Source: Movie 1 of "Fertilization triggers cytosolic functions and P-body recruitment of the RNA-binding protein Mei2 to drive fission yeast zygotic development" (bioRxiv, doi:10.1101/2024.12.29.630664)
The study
The authors use live imaging and genetics in Schizosaccharomyces pombe to follow regulators of zygotic development (Mei3, the kinase Pat1 that Mei3 inhibits, and the RNA-binding protein Mei2) and to ask in which cell compartment they act. Cells are starved of nitrogen so that P- and M-type gametes can mate.

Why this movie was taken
It is part of the basic description of Mei3 and Pat1. Panel A (one row): cells with endogenous Mei3 tagged with sfGFP. Panel B (two rows): cells with endogenous Pat1 tagged with three sfGFPs, in mei3 wild type (top) and mei3Δ (bottom). Columns, left to right: brightfield; NLS-mTagBFP2 (blue, nuclei); the sfGFP-tagged protein (green); mCherry (magenta), made from an M-cell-specific promoter, whose spread into a partner reports cytoplasmic mixing at cell fusion. Epifluorescence at about 25°C. A and B have separate clocks (hr:min), both starting at 00:00; in the last frame A reads 10:20 and B reads 18:00. Scale bars 2 µm.

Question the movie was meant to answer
When and where in the cell are Mei3 and Pat1 seen during sexual reproduction, and does Pat1 differ when mei3 is deleted?

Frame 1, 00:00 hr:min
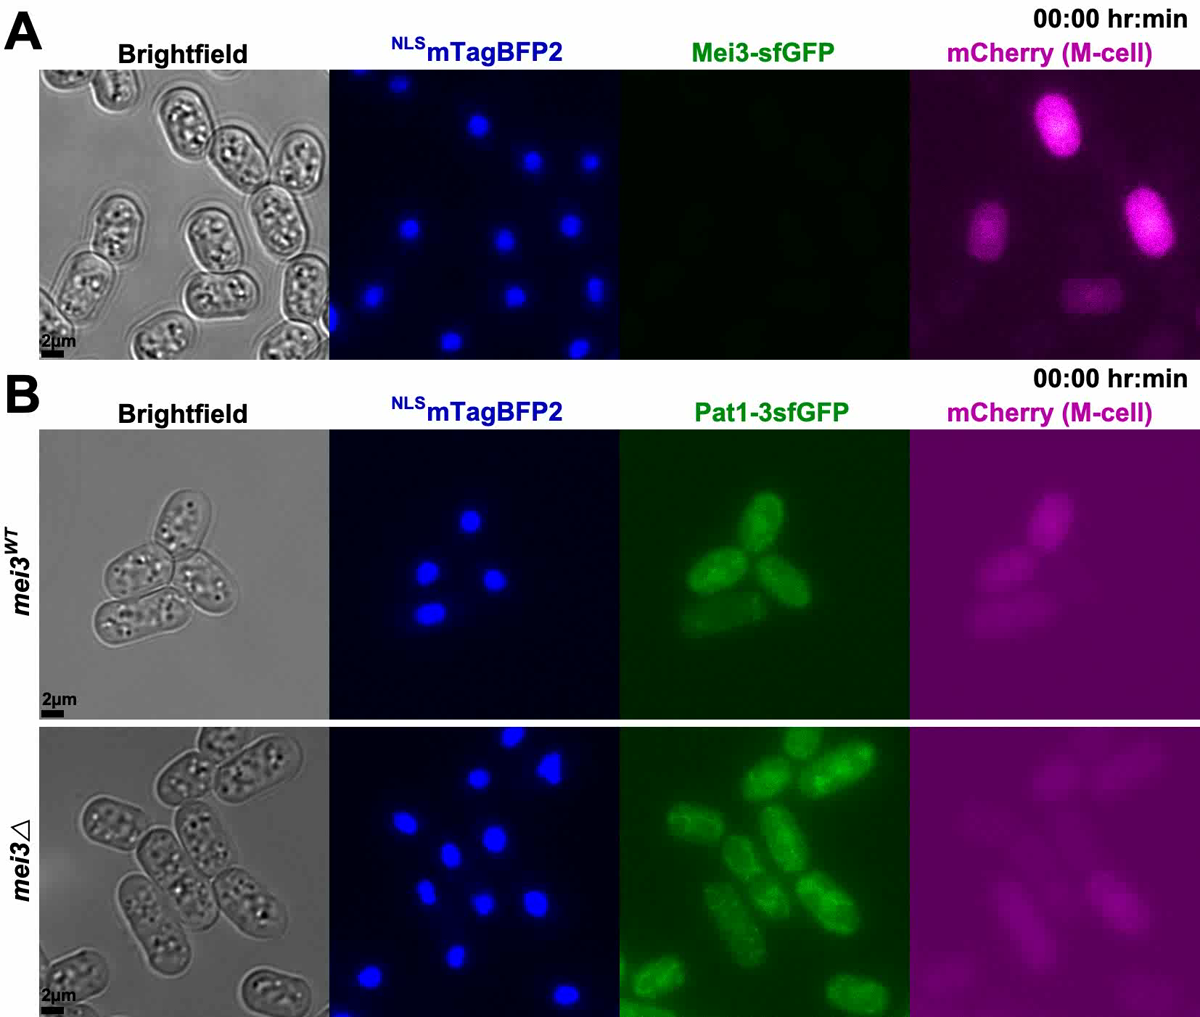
Nitrogen-starved fission yeast leave the cell cycle and become haploid P or M gametes that pair, grow toward each other and fuse into a zygote. In other work, fusion brings together the P-cell factor Pi and the M-cell factor Mi, which jointly switch on *mei3*. Mei3 then inhibits the kinase Pat1, freeing the RNA-binding protein Mei2 to drive meiosis and block further mating (PMC7815208). The movie asks when and where Mei3 appears, and whether Pat1's level or location depends on it.

At the start, most cells look like gametes before fusion: short and rounded, with a single compact nucleus and no obvious mating projections or fused pairs. A few have not yet left the cell cycle. Two long *mei3Δ* cells hold two nuclei each and are finishing division. The M-cell promoter is already active in some cells, strongly in two of the Mei3-sfGFP field and weakly in others, so M cells are probably at different stages of differentiation. mCherry remains confined to individual cells, giving no sign of cytoplasmic mixing.

Mei3-sfGFP is undetectable even in bright M cells, so mating-type expression alone has not produced visible Mei3. Pat1-3sfGFP, by contrast, is already present across the cell bodies in both genotypes, patchily and at varying levels, without clear nuclear concentration. Pat1 therefore precedes its inhibitor, and *mei3* deletion causes no obvious difference yet.

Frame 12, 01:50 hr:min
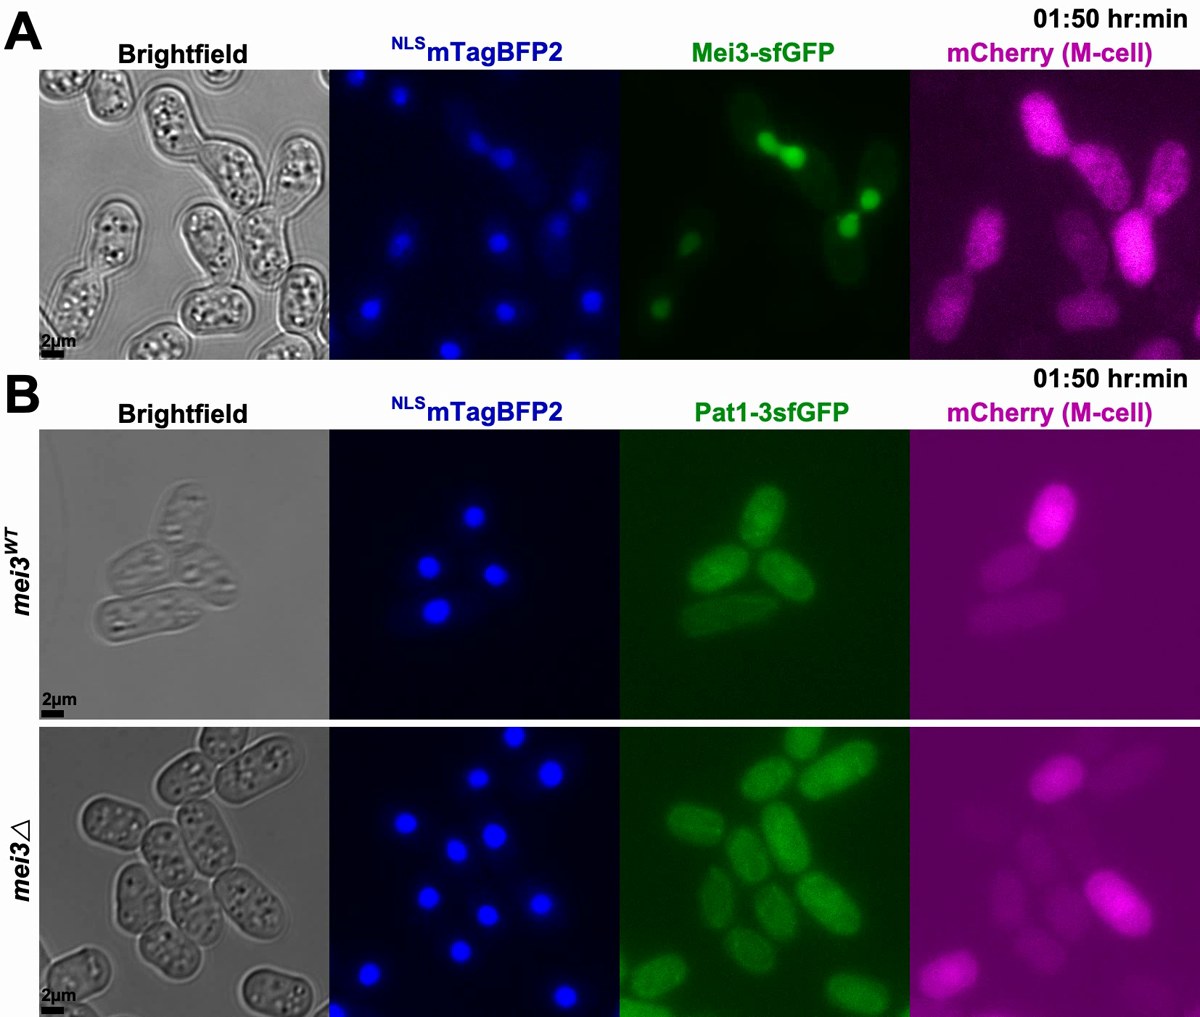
In the Mei3-sfGFP field, gametes fused, and their zygotes quickly switched on Mei3. Mating necks join the partners, and M-cell mCherry, still confined at 01:10, had entered two partners by 01:20 and a third by 01:30, when Mei3 was barely visible. By 01:50 Mei3 is bright in both still-separate nuclei of two zygotes and weaker in the third. A fourth pair, with mCherry only now entering the partner, shows none. This order, with Mei3 visible about 10–20 minutes after mixing, supports induction by combined P and M factors, probably with protein made in the shared cytoplasm entering both nuclei. The strong nuclear enrichment makes the nucleus a plausible site of Pat1 inhibition, but does not prove it. The two Mei3-brightest zygotes also have dimmer nuclear NLS-mTagBFP2 and a cytoplasmic haze, suggesting leakage or redistribution.

The Pat1 fields lag: M-cell mCherry rises without fusion, so Pat1, still spread through the cells, cannot yet reveal Mei3 dependence. Both dividing *mei3Δ* cells have meanwhile separated into daughters, each with one nucleus, adding late-formed cells to the pool of potential gametes.

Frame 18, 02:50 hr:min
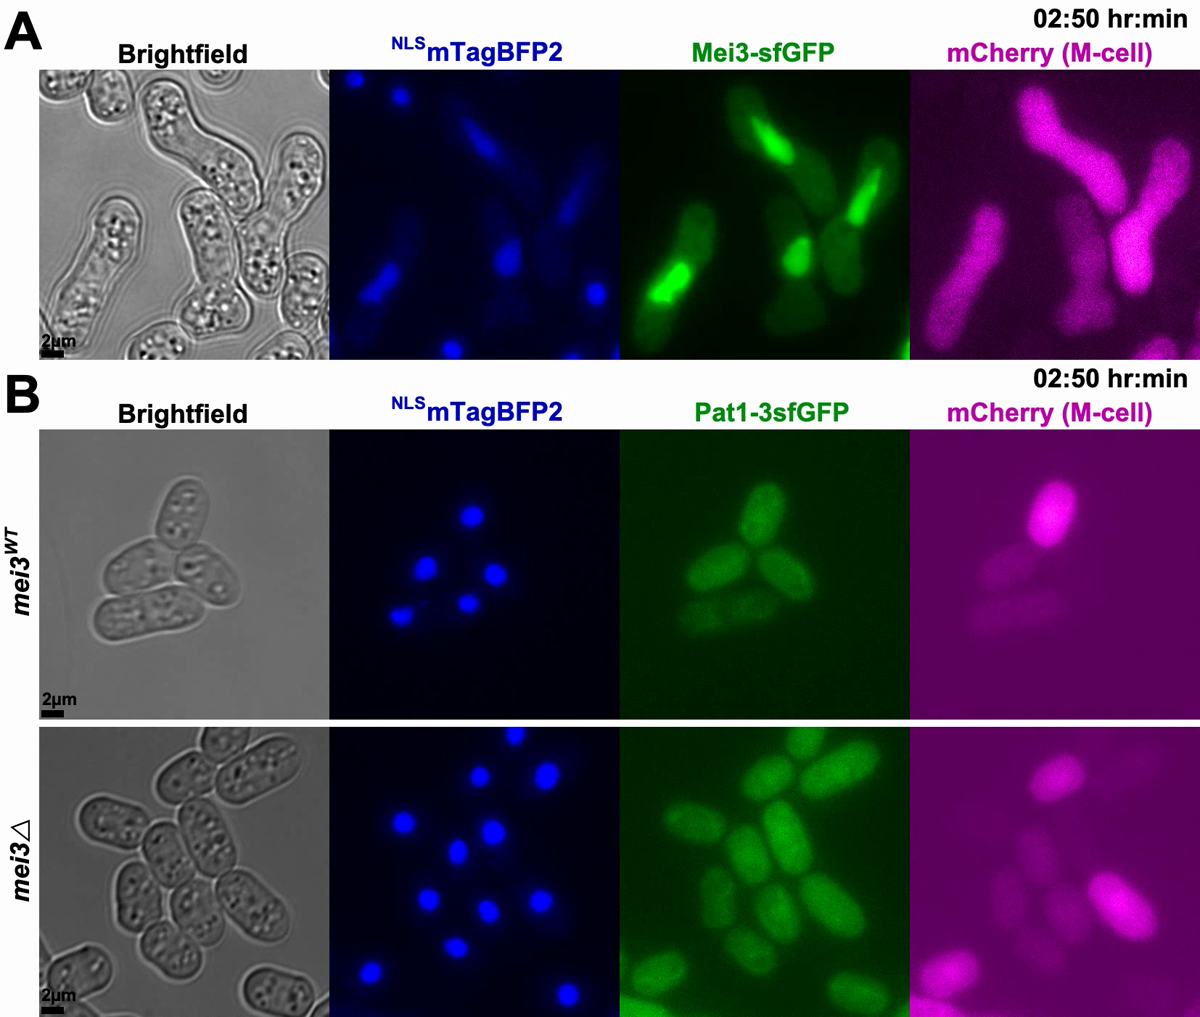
The Mei3-positive zygotes have completed karyogamy and are probably entering meiotic prophase. Their paired nuclei came together into one body, in the earliest zygote by 02:00 and in the next two by 02:10 and 02:20. The fourth pair repeats the sequence: faint Mei3 appeared in both nuclei at 02:00 and strengthened as they converged, and they formed one nucleus by 02:40. Mei3 induction therefore precedes nuclear fusion. The three older nuclei stretch and change shape and position, resembling the dynein-driven horsetail movement known to help homologues pair, although ten-minute sampling cannot resolve its oscillations.

Mei3 stays mainly nuclear, with a growing cytoplasmic pool, so Pat1 inhibition could continue beyond fusion. NLS-mTagBFP2 haze now also appears in the fourth zygote, suggesting that its redistribution accompanies zygotic development.

Pat1 remains diffuse in both unfused fields, leaving Mei3 dependence untested. One long *mei3* wild-type cell split its nucleus in two by 02:20, so cycling cells persist in both genotypes.

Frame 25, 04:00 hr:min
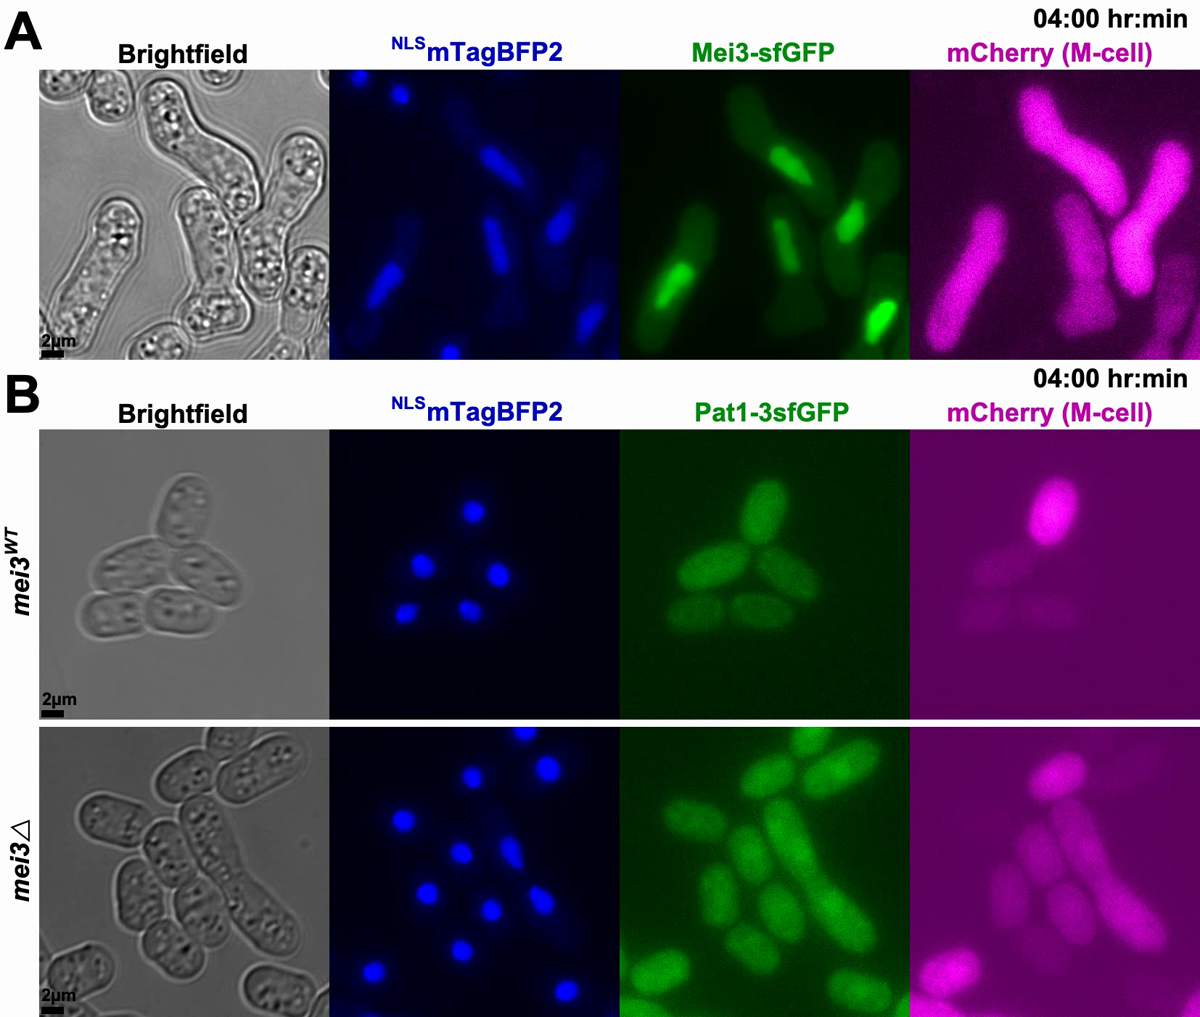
The Mei3-positive zygotes remain in a state consistent with meiotic prophase. Their fused nuclei keep stretching, shortening and shifting along the cell, and the fourth zygote's rounder nucleus has now elongated too, supporting the horsetail interpretation. Mei3 stays concentrated in these nuclei but is somewhat dimmer, perhaps because synthesis has slowed, although bleaching could contribute. A fifth pair repeats the sequence: Mei3 is bright in two separate nuclei at 03:40, and they have become one elongated nucleus by 04:00.

The first *mei3Δ* zygote has formed. By 03:30, mCherry from the bright M cell had spread into its neighbour, which stays dimmer than the M half at 04:00, so the neck probably still slows mixing. Mei3 is therefore not required for cell fusion. The two nuclei have moved closer but remain separate, so karyogamy is not yet tested. A faint NLS-mTagBFP2 haze extends through this zygote too, so that redistribution probably does not need Mei3. Pat1 stays spread through the zygote, with at most a slight nuclear rise. In the *mei3* wild-type field, the binucleate cell divided into two without any mating, so the matching Pat1 comparison is still missing.

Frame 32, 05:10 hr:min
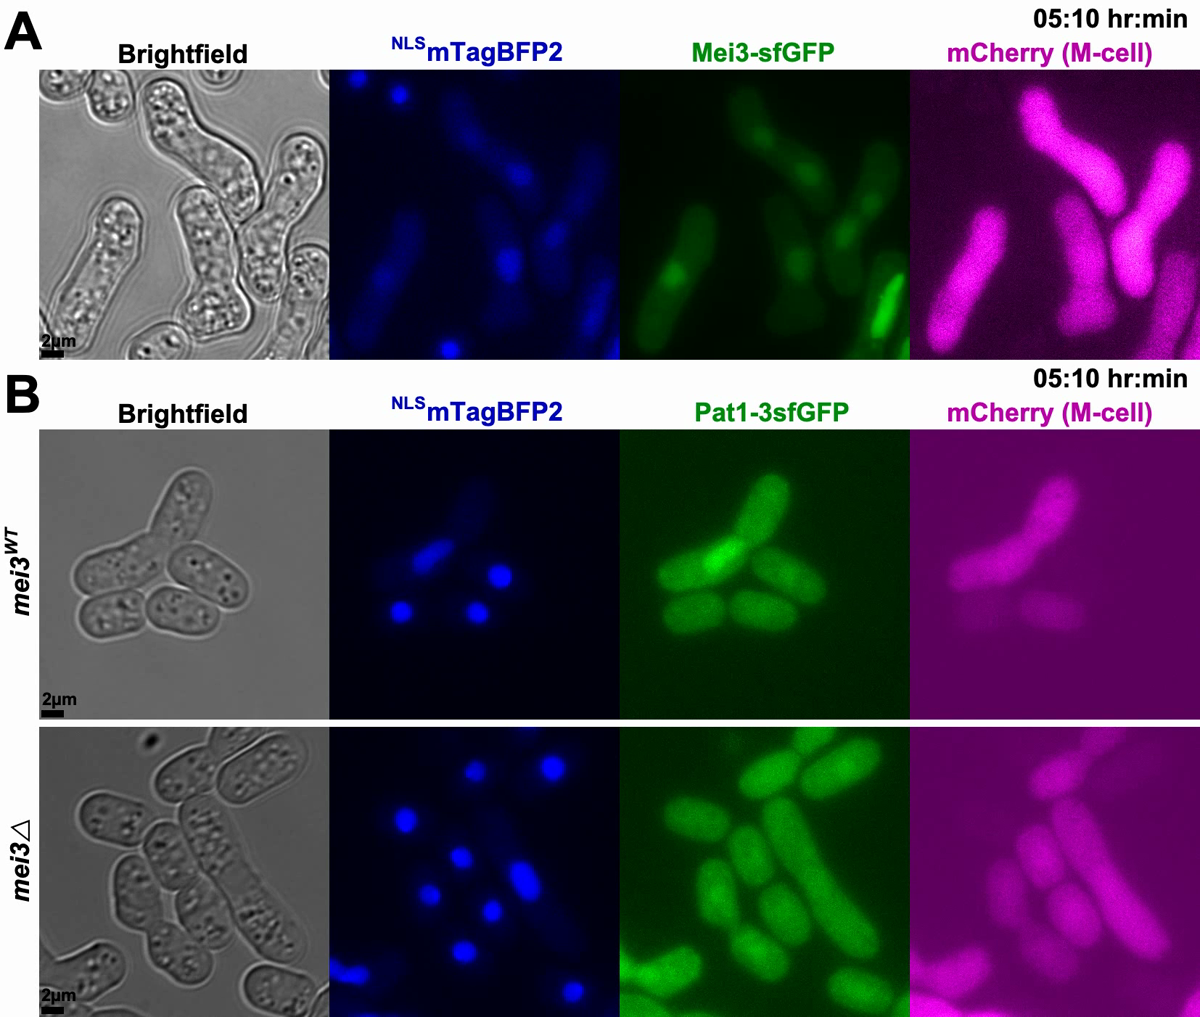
Pat1 now depends visibly on Mei3. In the *mei3* wild-type field, mCherry shows that the bright M cell and its partner had fused by 04:30. Pat1-3sfGFP was then enriched by 04:40, clearly in the partner's nucleus and more faintly in the M nucleus, and by 04:50 in both. The nuclei joined by about 05:00, and the elongated fused nucleus now holds the brightest Pat1, about 1.8 times the surrounding cytoplasm compared with about 1.3 in gametes. In the oldest *mei3Δ* zygote, the nuclei merged around 04:10–04:20, so karyogamy does not require Mei3, yet Pat1 shows only a slight nuclear rise. A second *mei3Δ* pair fused at 04:40 and has joined its nuclei by 05:10, also without strong Pat1 accumulation. Mei3 therefore appears to promote Pat1's nuclear accumulation, probably by binding and retaining it there, although import or stabilisation could contribute.

The four older Mei3 zygotes are leaving prophase. Their nuclei stopped stretching and became compact around 04:20–04:40, then nuclear Mei3 fell sharply. Two now show paired nuclear bodies, consistent with meiosis I. The younger fifth zygote stays elongated and Mei3-bright in the same field, so bleaching alone cannot explain the loss; reduced synthesis plus degradation is more likely.

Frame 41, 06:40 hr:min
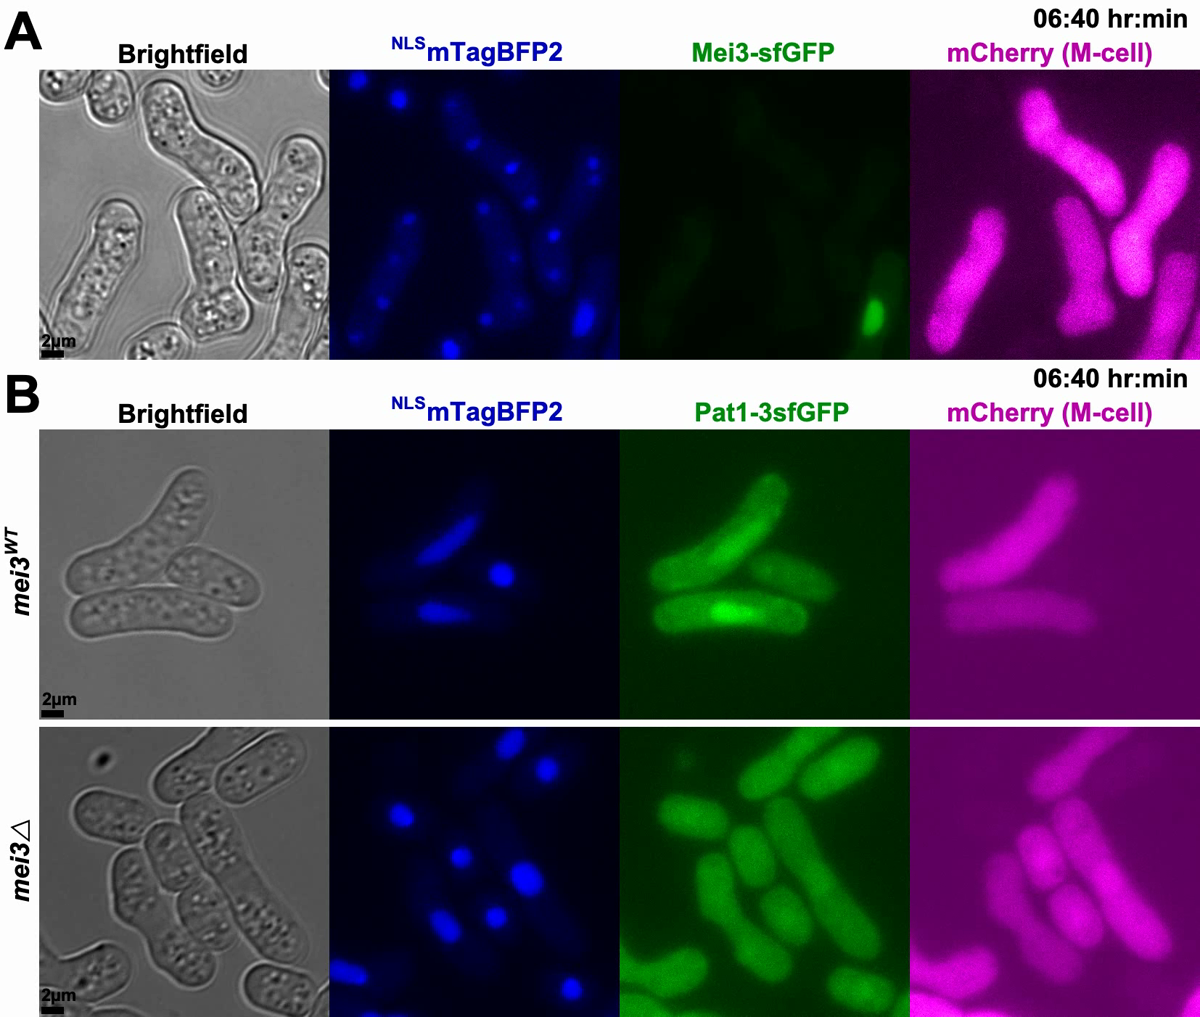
The four older Mei3 zygotes have completed both meiotic divisions. Their paired nuclei moved apart by 05:40, still carrying a little Mei3, NLS-mTagBFP2 dispersed as a cytoplasmic haze around 06:00, and by 06:40 each zygote held four small nuclei. In other work, nuclear and cytoplasmic proteins mix briefly during fission yeast anaphase II (PMC4735346), which could explain this dispersal. The NLS reporter re-entered the daughter nuclei but Mei3 did not; it is nearly undetectable throughout these cells, favouring degradation over mere leakage. The younger fifth zygote keeps bright nuclear Mei3 in a now more compact nucleus, probably nearing the end of prophase.

A second *mei3* wild-type pair repeats the Pat1 response. Its partners are the sister cells of the earlier division, one of which had just raised its M-cell mCherry, as expected if the strain switches mating type. They fused by 05:40 with faint nuclear Pat1, bright in both separate nuclei by 06:00, and hold one elongated fused nucleus by 06:40. Enrichment again precedes karyogamy. Two more *mei3Δ* pairs, one also of sisters, fused their nuclei by about 06:00, yet Pat1 rises only slightly in their nuclei. The oldest *mei3Δ* zygote's nucleus stays compact, without the stretching seen in wild type, suggesting it has not entered normal meiotic prophase.

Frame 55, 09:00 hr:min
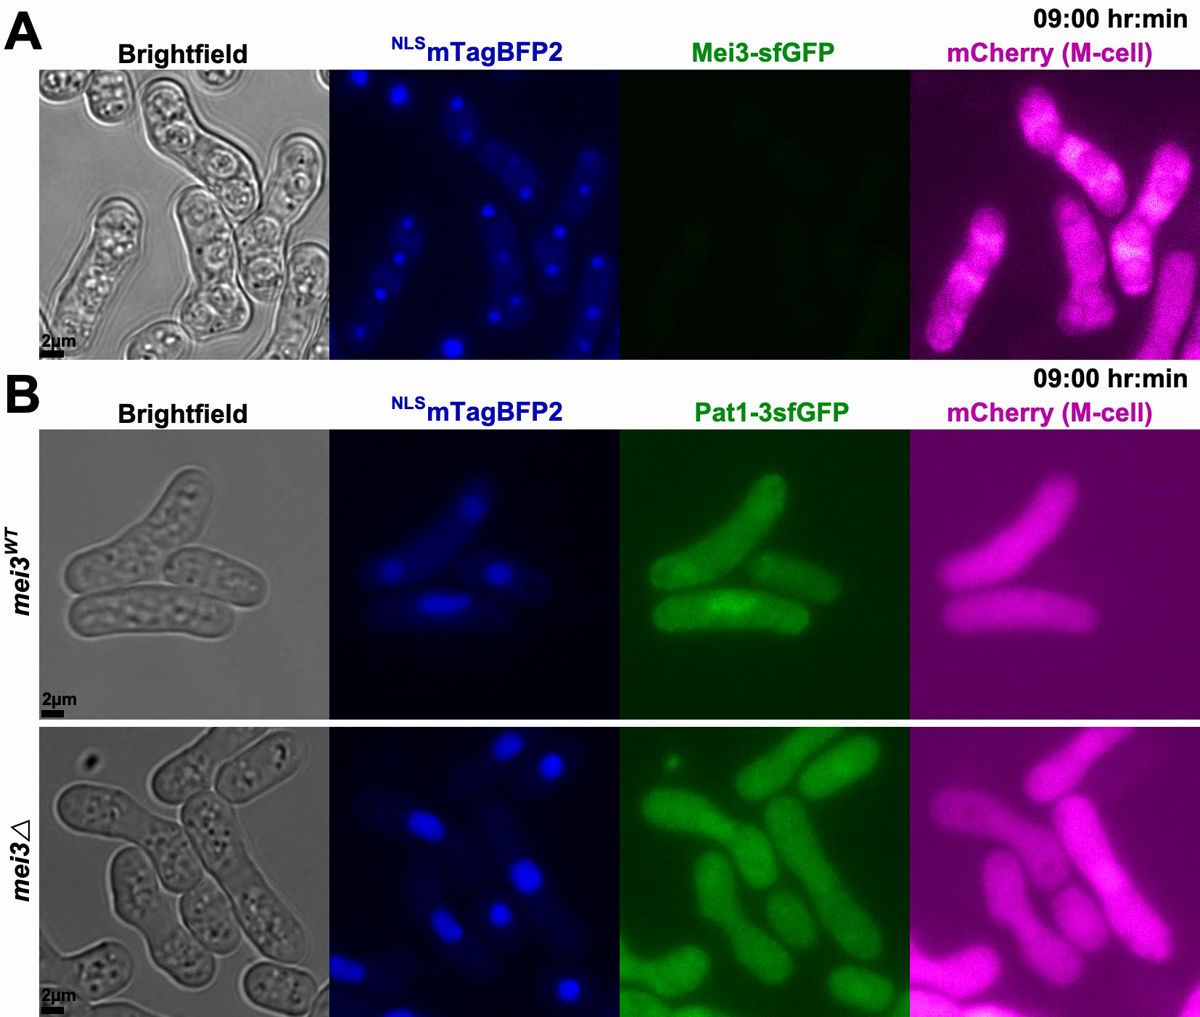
The four older Mei3 zygotes are now packaging their meiotic products into spores. M-cell mCherry becomes uneven from about 07:00–07:30, and by 09:00 brightfield shows rounded outlines in each zygote, suggesting that forming forespore membranes partition the shared cytoplasm. Mei3 stays undetectable. The fifth zygote repeats its loss: nuclear Mei3 falls sharply at about 07:30, persists faintly in a separating nucleus until about 08:20, and is gone by 09:00, when several small nuclei are visible. Clearance thus again spans prophase exit and the divisions.

Nuclear Pat1 shows a similar end. The oldest *mei3* wild-type zygote's nucleus becomes compact by 07:30, Pat1 enrichment falls around 08:00–08:20, and two well-separated nuclei at 08:30 indicate meiosis I, with Pat1 back near its gamete pattern. The younger zygote keeps both its elongated nucleus and nuclear Pat1. Losing Mei3 probably releases Pat1.

Another *mei3Δ* pair fuses by 07:10 and completes karyogamy by about 08:00. Its nuclei show a weak, brief Pat1 rise after fusion, as other *mei3Δ* pairs did; epifluorescence depth could contribute, but a small Mei3-independent response is possible. Strong, sustained accumulation still appears only with Mei3, and older *mei3Δ* zygotes remain undivided.

